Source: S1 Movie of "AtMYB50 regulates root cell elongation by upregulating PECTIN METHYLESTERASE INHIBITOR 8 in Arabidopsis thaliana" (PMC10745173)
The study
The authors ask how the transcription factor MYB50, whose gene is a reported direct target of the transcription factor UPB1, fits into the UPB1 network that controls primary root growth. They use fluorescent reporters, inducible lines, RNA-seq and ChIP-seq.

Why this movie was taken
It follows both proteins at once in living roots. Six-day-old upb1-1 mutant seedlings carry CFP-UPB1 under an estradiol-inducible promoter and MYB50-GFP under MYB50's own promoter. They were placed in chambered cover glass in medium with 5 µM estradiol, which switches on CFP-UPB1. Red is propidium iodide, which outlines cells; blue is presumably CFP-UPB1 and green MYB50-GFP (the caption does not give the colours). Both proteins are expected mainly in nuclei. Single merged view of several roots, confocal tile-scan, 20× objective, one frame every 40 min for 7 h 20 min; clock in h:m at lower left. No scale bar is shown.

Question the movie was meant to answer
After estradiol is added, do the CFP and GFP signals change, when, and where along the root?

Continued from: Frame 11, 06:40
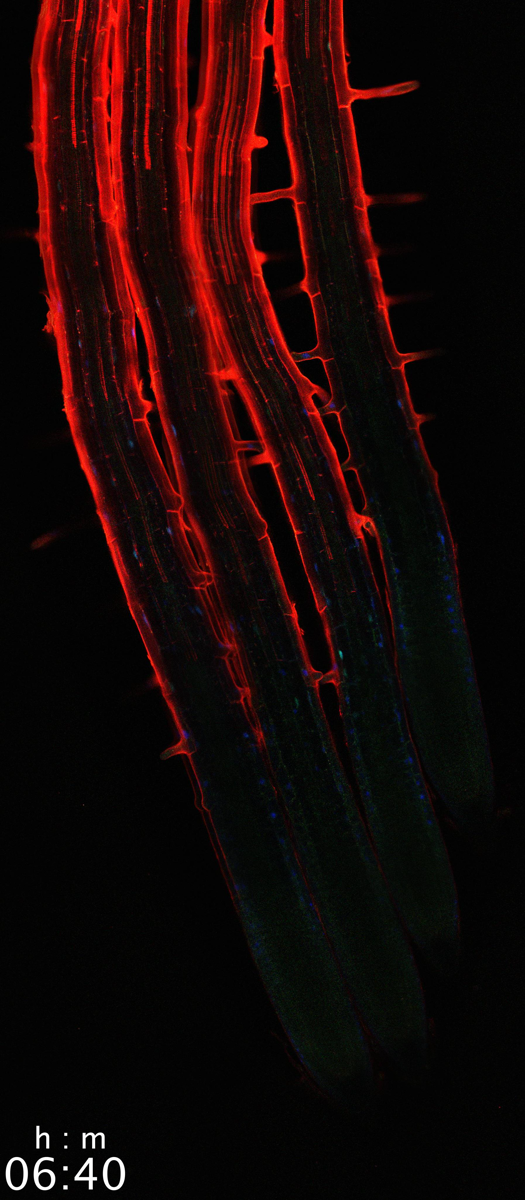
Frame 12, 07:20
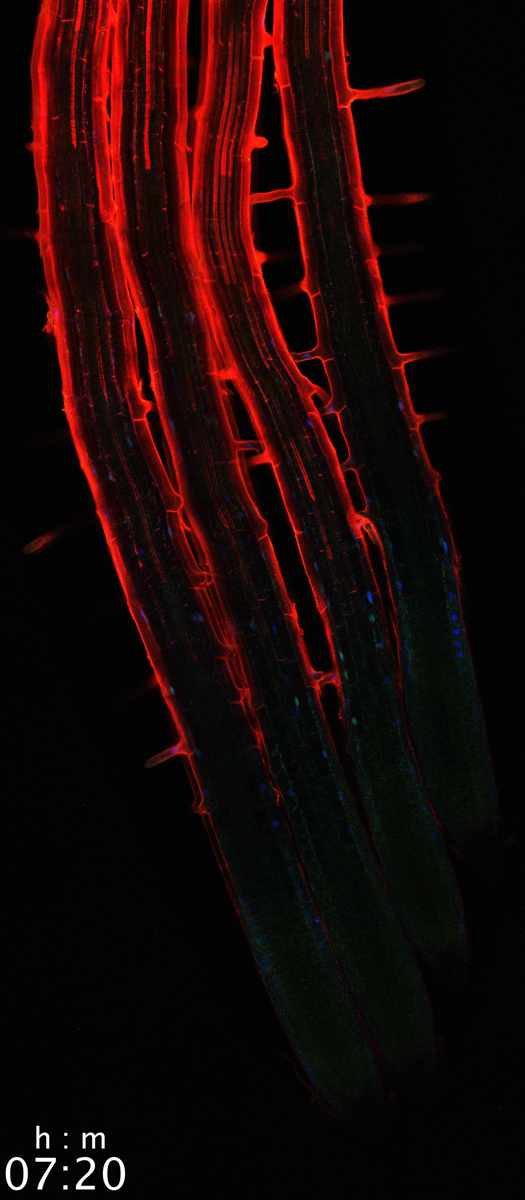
CFP-UPB1 has now reached the shootward end of the meristem, and MYB50-GFP rises again in a more tipward set of maturing cells. CFP-UPB1 forms a bright row along the rightmost root's outer flank and dense rows on both flanks of the leftmost root, beginning about two and a half root widths from the tip. Their nuclei sit only about an eighth of a root width apart, so these cells have barely expanded. Small nuclei also mark the leftmost root's cap layer beside the meristem, but the inner, tipward meristem shows none.

MYB50-GFP nuclei that were faint at 06:40 brighten in place in three roots: one on the leftmost root's outer flank, a GFP-rich one inside the second, and several in the third, where a row of mixed nuclei runs past the hair-forming site. Their number only matches that at 03:20, in different, younger cells, and the total signal stays lower. The third root's first bright nucleus loses GFP while keeping most of its CFP, so MYB50 seems to come and go as cells mature. A CFP-dominated nucleus just tipward of the second root's GFP-rich one shows that UPB1 alone does not predict MYB50.

In the leftmost root, a CFP-marked nucleus enters its lengthening hair, and a new bulge rises tipward. Tips keep advancing, but three of the four now move at little more than half their early pace. The rising CFP and falling GFP in older cells suit repression by UPB1 as well as ageing or bleaching; no uninduced root separates these.

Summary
In the root, the meristem makes cells that elongate and then differentiate. In earlier work, UPB1 helped set where division gives way to elongation by repressing peroxidase genes. Here estradiol drives CFP-UPB1 in the *upb1-1* mutant while MYB50-GFP reports from its own promoter.

At 00:00 only scattered nuclei carry either presumed signal. MYB50-GFP first rises at 01:20 in maturing tissue, and CFP-UPB1 induction becomes convincing at 02:00 in outer elongating and early differentiating cells. By 02:40 CFP-UPB1 is rising in nuclei that already held MYB50-GFP. CFP-UPB1 then spreads tipward through the elongation zone of all four roots, and by 07:20 it marks dense rows of small cells about two to two and a half root widths from the tip, plus the leftmost root's cap layer. MYB50-GFP peaks around 02:40–03:20, fades in older cells until about 06:40, and reappears in younger maturing cells at 07:20.

Growth does not stop, but it slows. Tips advance nearly half a root width per frame at 01:20; by the end three of the four manage about a quarter to a third and the rightmost about two fifths. Epidermal cells start hairs progressively closer to the tips, with CFP-marked nuclei moving to hair bases or into shafts.

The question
The two signals change differently. CFP-UPB1 rises steadily: bright nuclei increase from about 20 at 00:00, with a brief dip, to 33 at 02:00 and about 100 at 07:20, advancing from maturing and elongating cells to the shootward end of the meristem. MYB50-GFP appears earlier, from 01:20, in maturing cells, and does not keep rising; it moves tipward with maturation while older nuclei lose it.

In nuclei that can be followed, the ratio of GFP to CFP generally falls with time. A focus change alone would dim both, so this favours a real shift. The paper's companion close-up of a single nucleus, taken at its sharpest plane each time, shows the same: GFP falls by about two thirds while CFP rises about fivefold. This suits UPB1 lowering MYB50, but cell ageing or GFP bleaching would also fit. The movie does not support UPB1 switching MYB50 on, because several nuclei hold MYB50-GFP before CFP-UPB1 is strong.

The tipward meristem shows neither protein clearly in nuclei, but late tips are dim and out of focus. Channel identities are inferred, and no uninduced root is shown.

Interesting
1. Hair formation approaches the tip as growth slows. The youngest clear hair bulge lies about seven root widths from the tip at 02:00 but about five at 07:20 in the leftmost and third roots. UPB1 overexpression is known to shorten the meristem [PMC7525048], so UPB1 may hasten differentiation, or mounting may do so. Confidence is moderate. Compare solvent-treated roots and measure zone lengths in z-stacks.

2. MYB50 may be expressed transiently. On the leftmost root's flank, one nucleus goes from nearly three times more GFP than CFP at 01:20 to about equal at 04:40; the rightmost root's GFP-rich nucleus falls to a third at 05:20 and is gone by 06:00. UPB1 may repress MYB50, or MYB50 may pulse as cells mature. Confidence is moderate for the ratio shift, low for its cause. Track nuclei in three dimensions with and without estradiol, with a bleaching control.

3. CFP-UPB1 appears in outer elongating cells first and reaches small cells at the meristem's edge hours later. Estradiol access, dilution by division, protein turnover or detection depth could explain this. The pattern is fairly clear, its cause unknown. Induce a stable nuclear CFP from the same promoter, and test proteasome inhibition.

